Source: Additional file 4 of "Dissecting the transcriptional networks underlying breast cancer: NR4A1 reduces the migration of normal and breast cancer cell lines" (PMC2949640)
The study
The authors force expression of NR4A1, an orphan nuclear receptor, in normal human mammary epithelial and breast cancer cell lines, and test whether this affects migration, proliferation, apoptosis and adhesion.

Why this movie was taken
It is one of a pair of time-lapse movies of the scratch wound assay. This one shows control MCF-10A cells (normal mammary epithelial line, infected with empty retroviral vector); Additional file 5 shows MCF-10A cells expressing NR4A1. The shared caption names both; the assignment comes from the cross-references between the two files. A confluent monolayer was scratched with a 200 μl pipette tip, washed, and filmed at 37°C without carbon dioxide in Leibovitz's medium with 2% horse serum, EGF, insulin, hydrocortisone and cholera toxin. Single panel, greyscale transmitted light (looks like phase contrast; not stated), no fluorescent marker. The same field was imaged every 10 min for 24 h (145 frames). No clock or scale bar is visible in the frames supplied.

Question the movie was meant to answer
What do control cells do after the scratch over 24 h, and what do cell spreading, movement and division each contribute to any change in the cell-free area?

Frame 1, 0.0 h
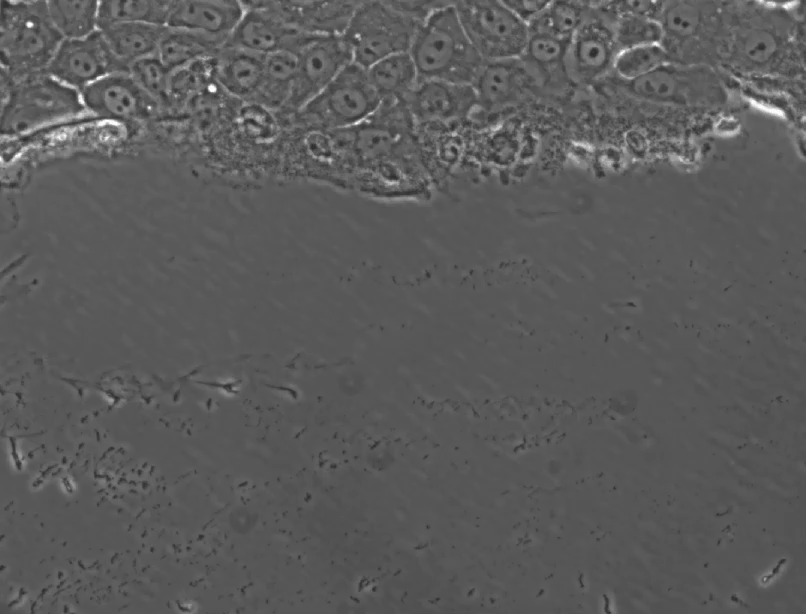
The system is a sheet of MCF-10A cells, non-tumorigenic human mammary epithelium, that has just lost its neighbours on one side. In such sheets cadherin junctions couple the cells, integrins anchor them, and crowding restrains movement and division. In other scratched epithelia, a free edge lets border cells polarise, push out Rac- and Arp2/3-driven lamellipodia and pull followers along through their junctions; the EGF in this medium favours both motility and cell-cycle entry. The control therefore asks how far cells carrying only empty vector advance, and whether they do so by flattening, travelling or adding cells.

At the start, the cells behind the edge are closely packed and polygonal, with distinct borders and interphase nuclei showing prominent nucleoli; none is clearly in mitosis. The border is injured rather than migratory: a granular, ragged rim holds vacuolated or shrunken cells, probably torn or dying, and part of the sheet looks thick and bright, as if retracted or folded. No broad lamellipodia are evident yet. The gap holds no intact cells, only small specks and tapered scraps, probably remnants of adhesions and cytoplasm left by scraped-off cells. Only one wound margin is in view, so any advance must be judged from this side.

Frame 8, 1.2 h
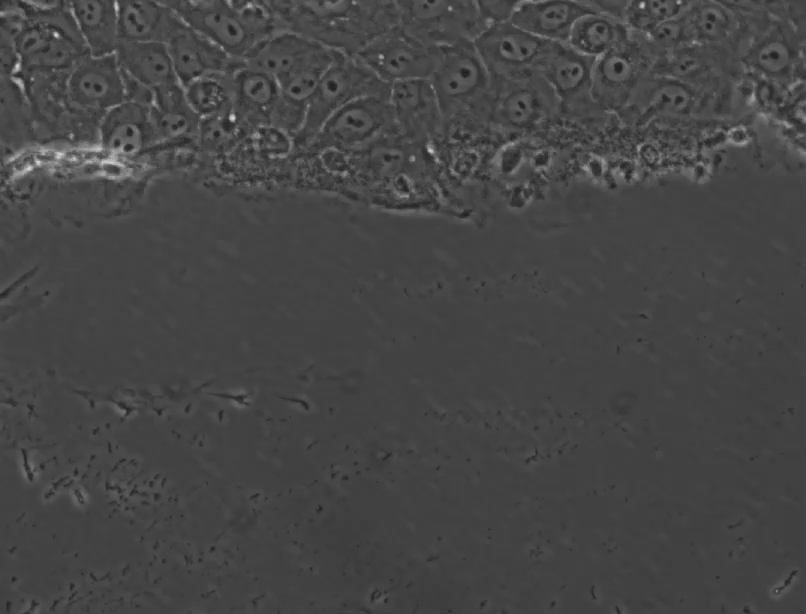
Over this first hour the sheet begins to respond: edge cells start protruding and some of the cells behind flatten and shift forward. From about 0.7 h thin, ruffled lamellae emerge beneath the thick fold, and another edge cell extends a narrow process into the gap. This is probably Rac- and Arp2/3-driven actin assembly gripping the exposed substrate. Just behind the fold, one cell's nucleus moves clearly toward the wound even after subtracting the field drift shown by the gap debris, so its body is travelling. Most other nuclei shift little.

Several bright cell borders farther back fade, suggesting that crowded cells are relaxing and thinning into the released space. Much of the granular rim stays put, and some of its damaged cells shrink into dark remnants, so advance is uneven and perhaps obstructed by dying material. Two cells behind the edge look rounded, one with dark internal clumps; mitotic entry or death is possible, but no cell visibly divides. The small gain so far comes from spreading and local movement.

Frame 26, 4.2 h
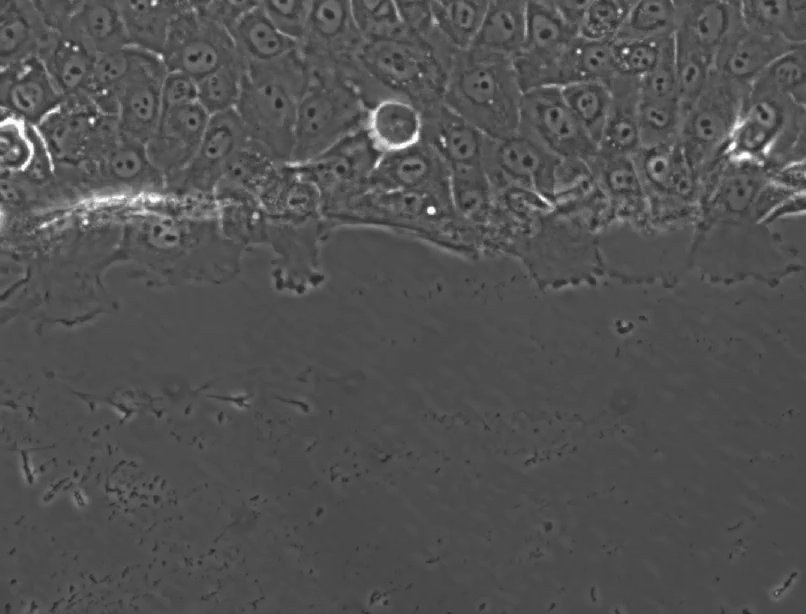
Within these three hours the sheet has switched from a damaged rim to active advance, led by its border cells. Several spread broad, thin lamellae with phase-dense ruffled tips, probably branched actin pushing the membrane forward and folding back where adhesion fails. They start beside the fold and at mid-margin, then extend along much of the front.

Cell bodies follow. The cell behind the fold carried its nucleus past it and emerged in front by about 3.2 h. Nuclei farther back also shift woundward while the gap debris stays fixed, so this is travel as well as flattening. Much of the granular rim clears, so dying material was only a temporary obstacle. Between protrusions, a smooth concave edge lags, perhaps held taut by contractile actomyosin.

The first clear division happens behind the front. A flat cell loses its nucleoli and draws in by 3.0–3.2 h, elongates and pinches with its chromatin in two separated masses at 3.3 h, and is two cells at 3.5 h that flatten by 3.8 h. Nearer the edge another cell is spherical at 4.2 h with tethers to its neighbours, suggesting mitosis. One added cell cannot explain the advance.

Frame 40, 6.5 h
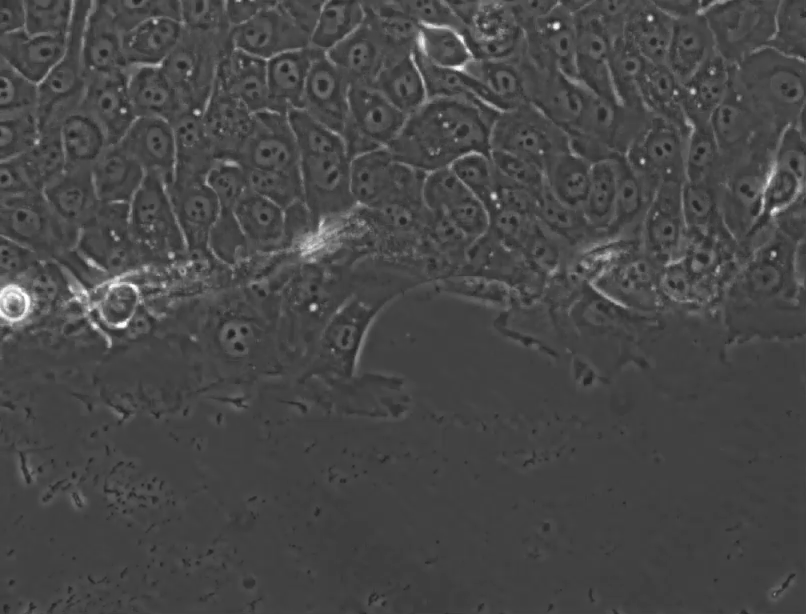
The sheet now moves as a unit, and a burst of divisions runs through the rows just behind its front. The large nucleus that emerged past the fold keeps advancing while the gap debris stays fixed, and the lamella ahead of it reaches the debris line. Followers flow the same way and new cells enter from behind, so the advance reflects travel through many rows, probably coordinated by junctional tension and EGF-driven motility.

Five cells divide in this interval. The earlier sphere is two lobes by 4.5 h; a neighbour touching it splits by 4.8 h, a third cell by 5.0 h and a fourth by 5.7 h, all within a few rows of the margin, while behind the fold a sphere at 5.0 h becomes paired cells by 5.3 h. The touching neighbour and the third cell pass from flat cell to two lobes in about 30–40 min. So soon after wounding, these cells were probably already late in their cycle. They are few beside the dozens of cells in view, so they do not account for the rapid advance. A ringed cell stays rounded throughout as it is carried to the fold, suggesting damage, extrusion or engulfment rather than mitosis.

Protrusion remains unstable: one broad lamella shrinks after 5.7 h, leaving narrow ruffled remnants. The concave edge moves forward but lags.

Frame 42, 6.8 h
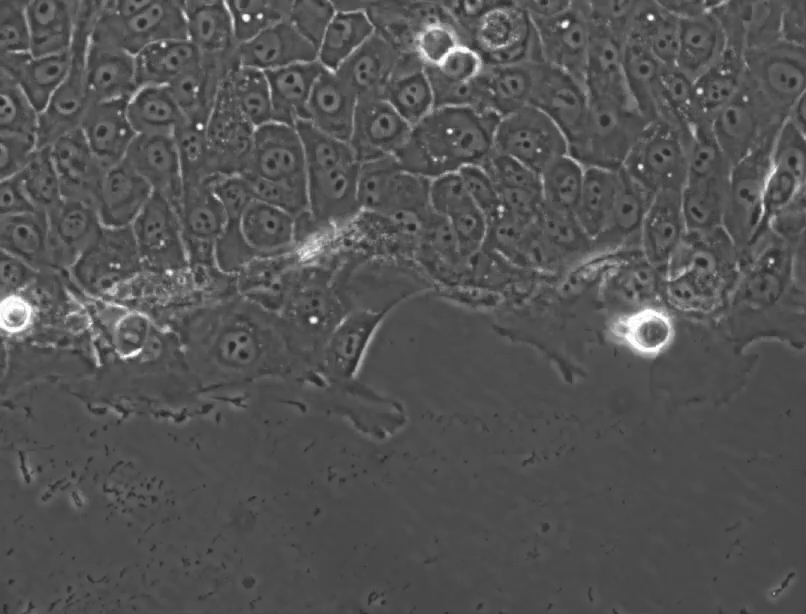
Two cells round up in quick succession, one deep in the sheet and one at its free edge. The deep cell, already drawn in and angular at 6.5 h, is a sphere at 6.7 h and two touching round cells by 6.8 h, so it has almost certainly divided. Rounding probably combines weakened substrate adhesion, cortical actomyosin tension and osmotic swelling.

The border cell collapses from a flat, spread shape to an angular body, then a sphere with a small side bulge. Mitotic entry is likely, but detachment or death remains possible until daughters appear or it respreads. If mitotic, division temporarily removes a spread cell from the front rather than helping it advance.

Neighbours keep exploring: a very thin lamella extends into the gap beside the rounded cell, while the broad lamella near the fold pushes its tip past its earlier position. The large leading nucleus and the concave edge gain only slightly against fixed debris, so the immediate gain comes mainly from spreading.

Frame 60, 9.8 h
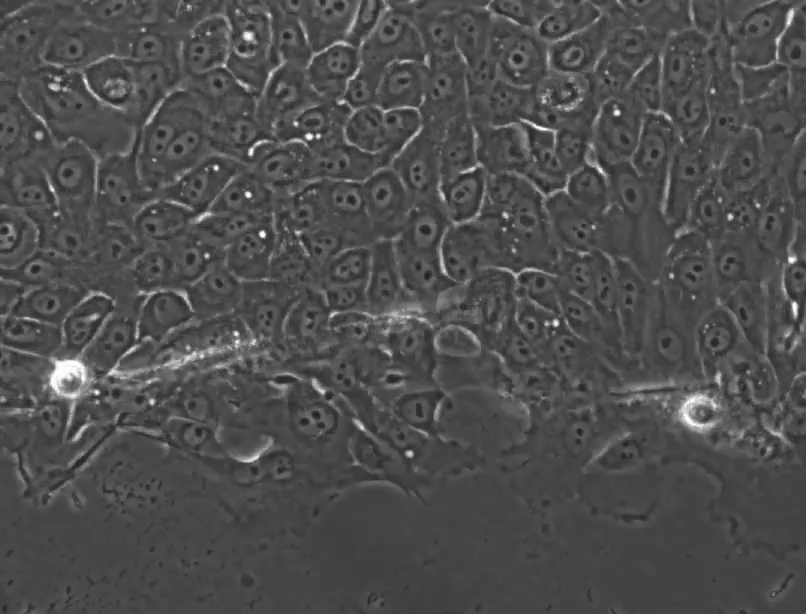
The sheet keeps moving as a connected layer, and its leaders cycle through protrusion and retraction. The fold, the large leading nucleus and rows of followers all move toward the wound while gap debris stays fixed, so travel still dominates. The broad lamella near the fold narrows to a taut strand by 8.3 h, then broad lamellae re-form along that front. The concave edge lags until 9.3 h; by 9.8 h cells have advanced around it, leaving smooth patches that are probably enclosed bare substrate or very thin lamella.

The rounded border cell was mitotic: it becomes two lobes at 7.2 h, and its daughters start to flatten by 7.8 h. One spreads at the edge, but the other appears to round up again and is a bright sphere by 8.3 h, so division returned only one of them to the front. That sphere and another beside the fold persist without dividing, suggesting poor attachment or death.

Two more cells divide behind the front. One a few rows behind the fold is paired at 7.8 h. A long, narrow cell farther back rounds up by 8.3 h with a central chromatin plate, separates its chromatin at 8.5 h and is two cells by 8.7 h.

The ringed cell moves ahead of the fold and its ring nests within a spread outline before disappearing, so respreading or engulfment now fits better than extrusion.

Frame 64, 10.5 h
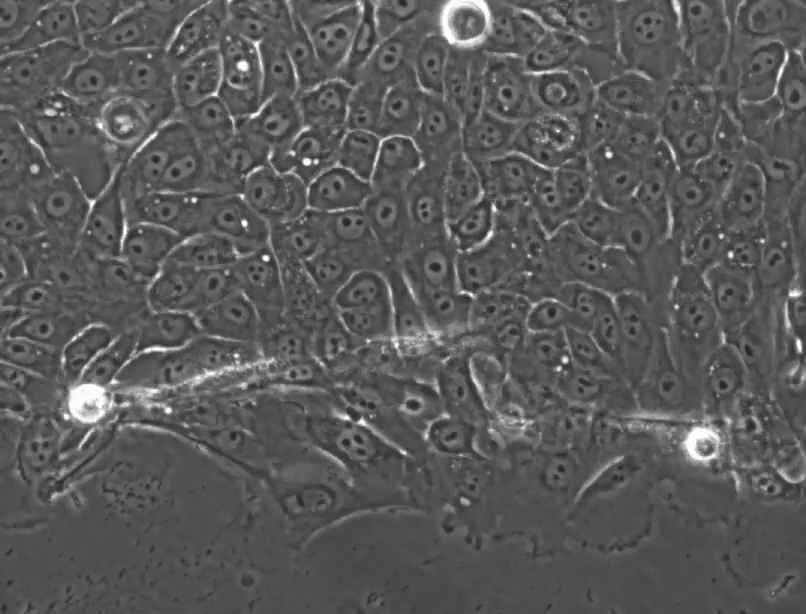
The sheet continues its collective advance, and neighbouring cells now close the spaces between its leaders. Against fixed gap debris, the large leading nucleus, the fold and followers many rows back all move woundward by similar amounts, so travel still dominates over thinning of the front rows. A leader ahead of the fold pushes out a broad, curved lamella.

The smooth patches separate into different structures. The largest shrinks by 10.2 h as cells converge there, fitting closure of an enclosed space, though lamellar withdrawal is possible. Beside it, the bright crescent glides forward before vanishing by 10.3–10.5 h, more like a lamella sliding over or under a neighbour than bare substrate.

A new concave margin lengthens between the stationary tapered strand and the departing leader, probably under actomyosin tension.

Both bright spheres are carried along without dividing. Another rounded cell enters from behind at 10.3 h; mitosis is possible, but no new division is certain.

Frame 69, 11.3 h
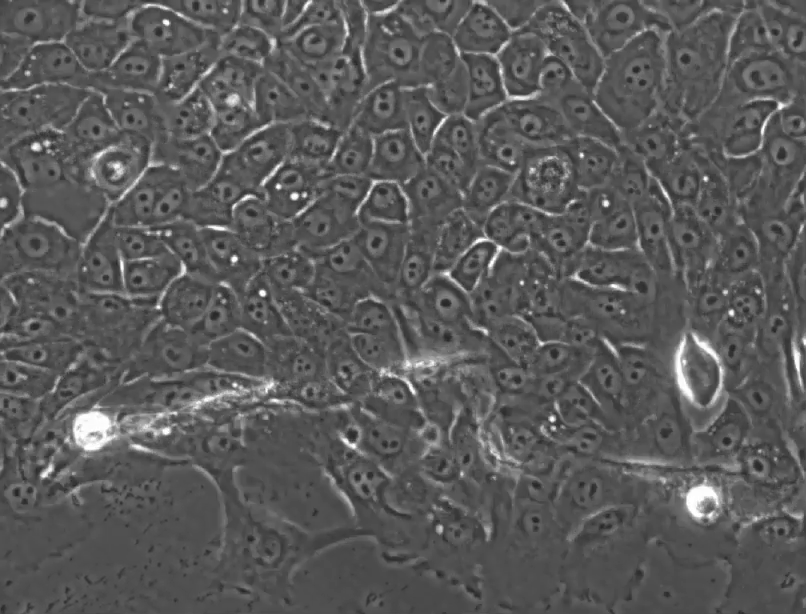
The sheet keeps advancing collectively, but tension now outpaces cohesion at one leader. The large leading nucleus, the fold and followers many rows back travel woundward by similar amounts against fixed debris. Behind the leader, a smooth window opens at 10.8 h and widens until the leader is joined to the sheet mainly by two thin arms. Its bright rim moves forward with the leader and thins by 11.3 h, so this is probably bare substrate exposed as stretched cells part and the leader's rear retracts; very thin lamella remains possible. Front spaces can thus reopen, and cell-free area need not fall steadily.

The rounded cell that entered from behind was mitotic: it becomes two lobes at 10.7 h and flattening daughters by 11.0–11.2 h, again far from the edge. A second cell, behind the fold, narrows into a spindle and then a bright-edged lens, probably entering mitosis, though loss of adhesion is possible. The two persistent bright spheres still do not divide.

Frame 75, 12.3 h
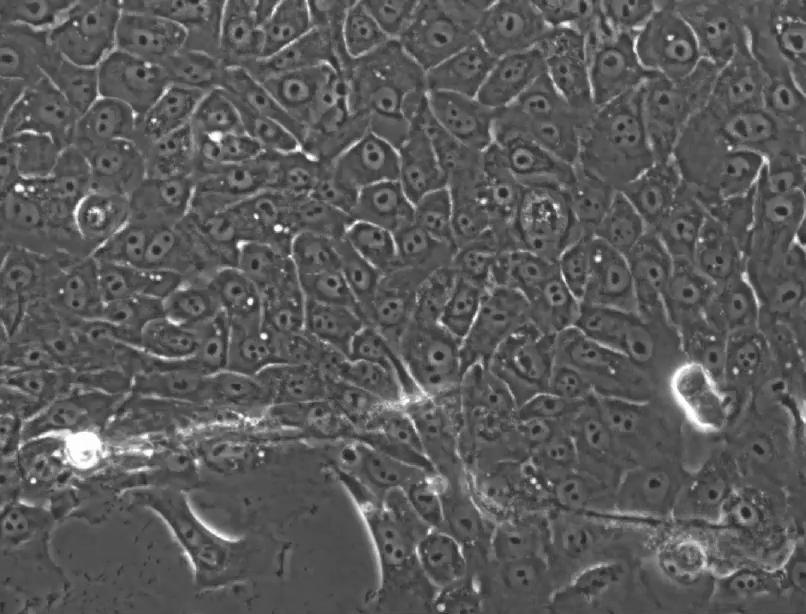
The sheet keeps advancing collectively while one leader loses its attachment. By 11.5 h one of its two arms has given way, probably because traction exceeded junction strength, and the window behind it joins the open gap, which supports the bare-substrate reading. The leader then narrows into a strand between taut, bright edges and shifts sideways with little forward gain. The margin it left recoils into a smooth concave arc, probably under actomyosin tension, so cell-free area is regained here even as fold and follower rows move woundward.

The lens-shaped cell behind the fold was mitotic: it is a sphere at 11.5 h, constricts at 11.7 h and is two lobes by 11.8 h. The daughters then press together and begin to elongate, but do not yet flatten, so they add number more than coverage.

The persistent sphere nearer the front loses its brightness without dividing and settles within a granular, spread outline. Respreading or engulfment by neighbours now fits better than simple detachment. The other sphere stays round.

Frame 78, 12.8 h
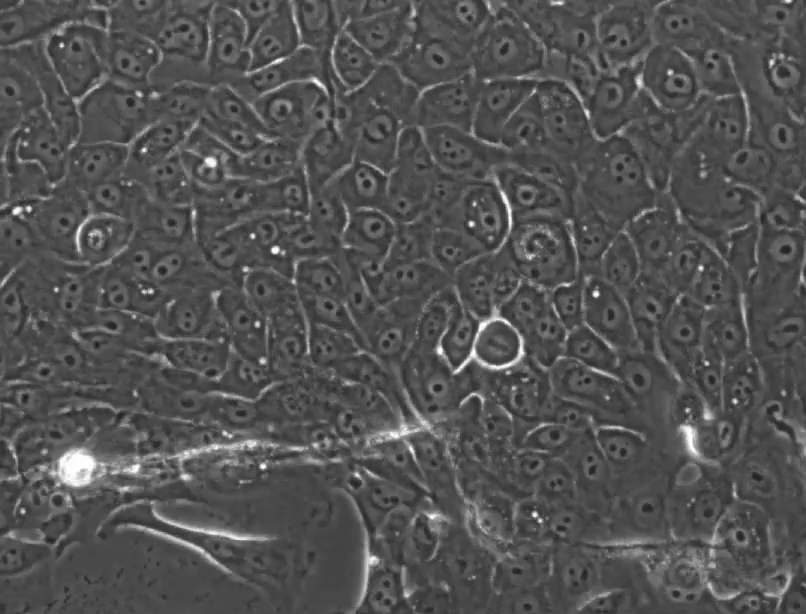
The sheet keeps its collective pace while its stretched leader turns along the wound instead of into it. The fold and nuclei many rows back shift woundward by similar amounts against fixed gap debris. The leader's strand swings nearly parallel to the margin, extending toward the neighbouring front, while its rear draws into a tapered tail. It has probably lost most of its remaining adhesion to the sheet, though thin contact cannot be excluded. Behind it, the smooth arc creeps forward, recovering some of the exposed substrate, and the side margin bows slightly into the gap.

The latest daughters stay bright and rounded until 12.7 h, then flatten abruptly by 12.8 h, as integrin adhesions probably re-form; only now do they add coverage. Another cell behind the fold draws in by 12.7 h and is a sphere at 12.8 h, still tethered to neighbours. Mitotic entry is likely, but daughters are not yet visible.

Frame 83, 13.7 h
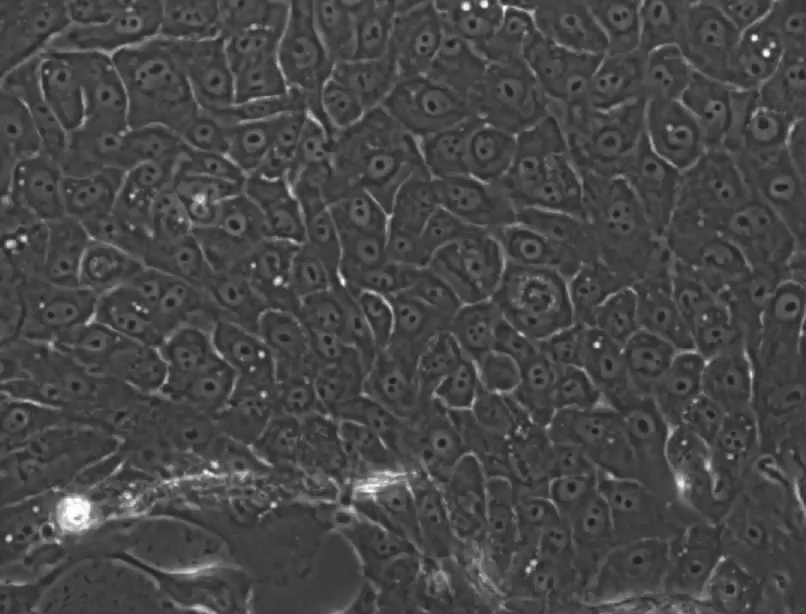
The cell that rounded behind the fold was mitotic. It is still a sphere with a dark central band at 13.0 h, probably its metaphase plate, and by 13.2 h it is two rounded daughters pressed against a neighbour. They lose their bright rims by 13.5–13.7 h, respreading faster than the previous pair. They keep smooth, rounded outlines at first, so they add number before much area.

The sheet flows on steadily: fold, persistent sphere and nuclei many rows back shift woundward by similar amounts, though few fixed landmarks remain here to subtract drift. The once-continuous fold breaks into a granular arc and a short bright bundle, probably as tension stretches retracted material flat.

Around the sideways leader, the reopened gap is being partitioned. A speckled oval becomes enclosed between leader and sheet, probably bare substrate; the smooth zone beside it may be very thin lamella bridging them. The leader may therefore be reconnecting, making its apparent detachment temporary.

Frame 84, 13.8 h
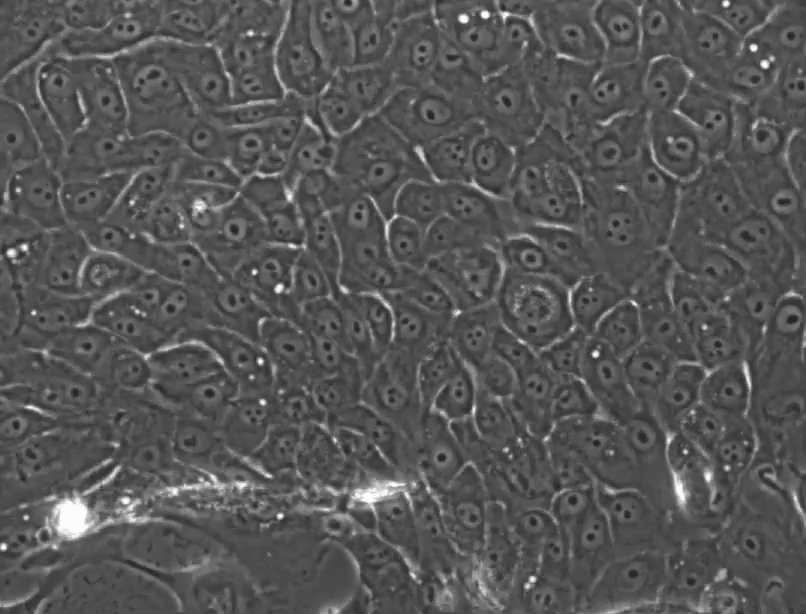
The sheet keeps moving collectively, while the partly closed space around the sideways leader barely changes size. Nuclei many rows back and the fold shift woundward by similar small steps. The rims of the speckled oval stay almost in place, so this is real cell travel rather than field drift. Followers are therefore closing on a slower margin here, perhaps because its remaining attachments resist their push. The oval keeps its specks but its bright lower rim dims, fitting a flattening, resealing leader edge; bare substrate is still the likelier content. Beside it, the curved side margin bows slightly farther into the gap.

Behind the fold, one cell moves a little faster than its neighbours, and its rear border sharpens into a bright arc, probably as actomyosin draws its rear forward. A smooth-outlined cell, possibly a recent daughter, loses part of its distinct rim as it blends into the sheet. No new division is certain, so this interval's gain is from movement.

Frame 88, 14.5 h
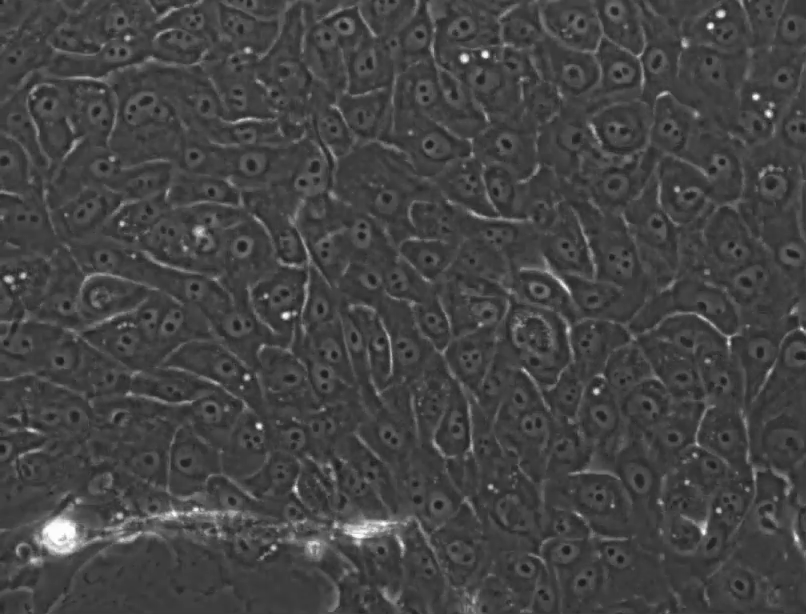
The leader's thin bridge to the neighbouring front fails, and one continuous smooth space replaces the partitioned gap. The smooth zone beside the speckled oval draws into a bright, taut streak at 14.0–14.2 h and leaves view by 14.3 h. It was probably thin lamella contracting and releasing its adhesions, exposing bare substrate. The reconnection I suggested at 13.7 h therefore did not hold; gap area here depends on both spreading and retraction.

The sheet still travels: nuclei many rows back and the fold's central part move woundward by similar amounts, while its end at the persistent sphere and the arc lining the gap gain less. Followers keep closing on this slower margin.

A flat cell just ahead of the fold becomes a granular, rounded body by 14.2 h and then shrinks. Death or detachment seems likelier than mitosis, as no daughters appear. Farther along the sheet, a narrow, bright-sided cell flattens by 14.3 h, adding some coverage.

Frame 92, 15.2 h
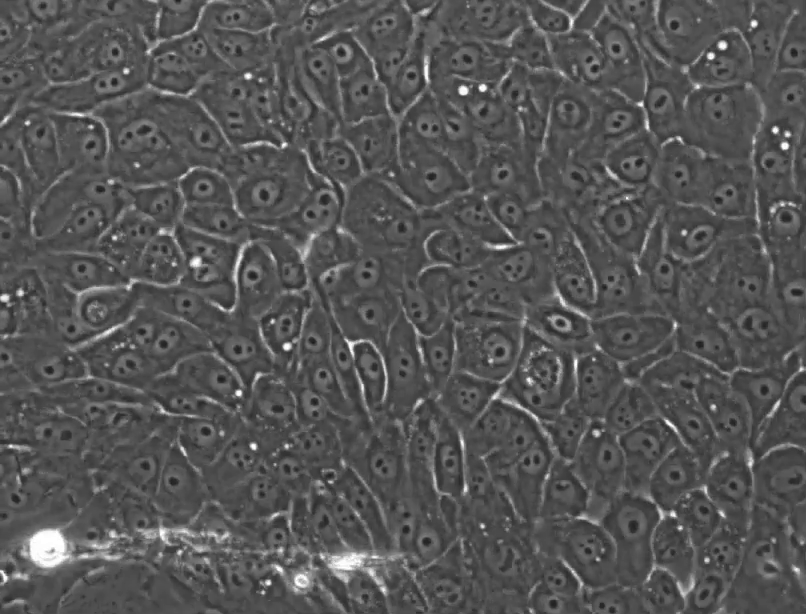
The sheet keeps moving woundward, but unevenly. Cells away from the persistent sphere advance about twice as far as those beside it, and nuclei many rows back move almost as much as those near the fold, so this is travel rather than front-row thinning. The fold shows the same gradient: its sphere end lags while its middle and far end move on, straightening its arch. Local attachment or retracted material probably drags on the neighbouring cells, shearing the sheet.

The reopened space ahead of the fold is shrinking in view. Granular cells now occupy its far side and the bright side margin is lost, so spreading probably helps, although part of the opening also moves out of frame.

The rounded body ahead of the fold becomes a compact ring by 14.7 h without daughters, strengthening the case for death or detachment. A cell deep in the sheet contracts into a bright-edged lens, possibly entering mitosis, but no division is certain. Sharper borders at 15.2 h appear field-wide and may reflect focus.

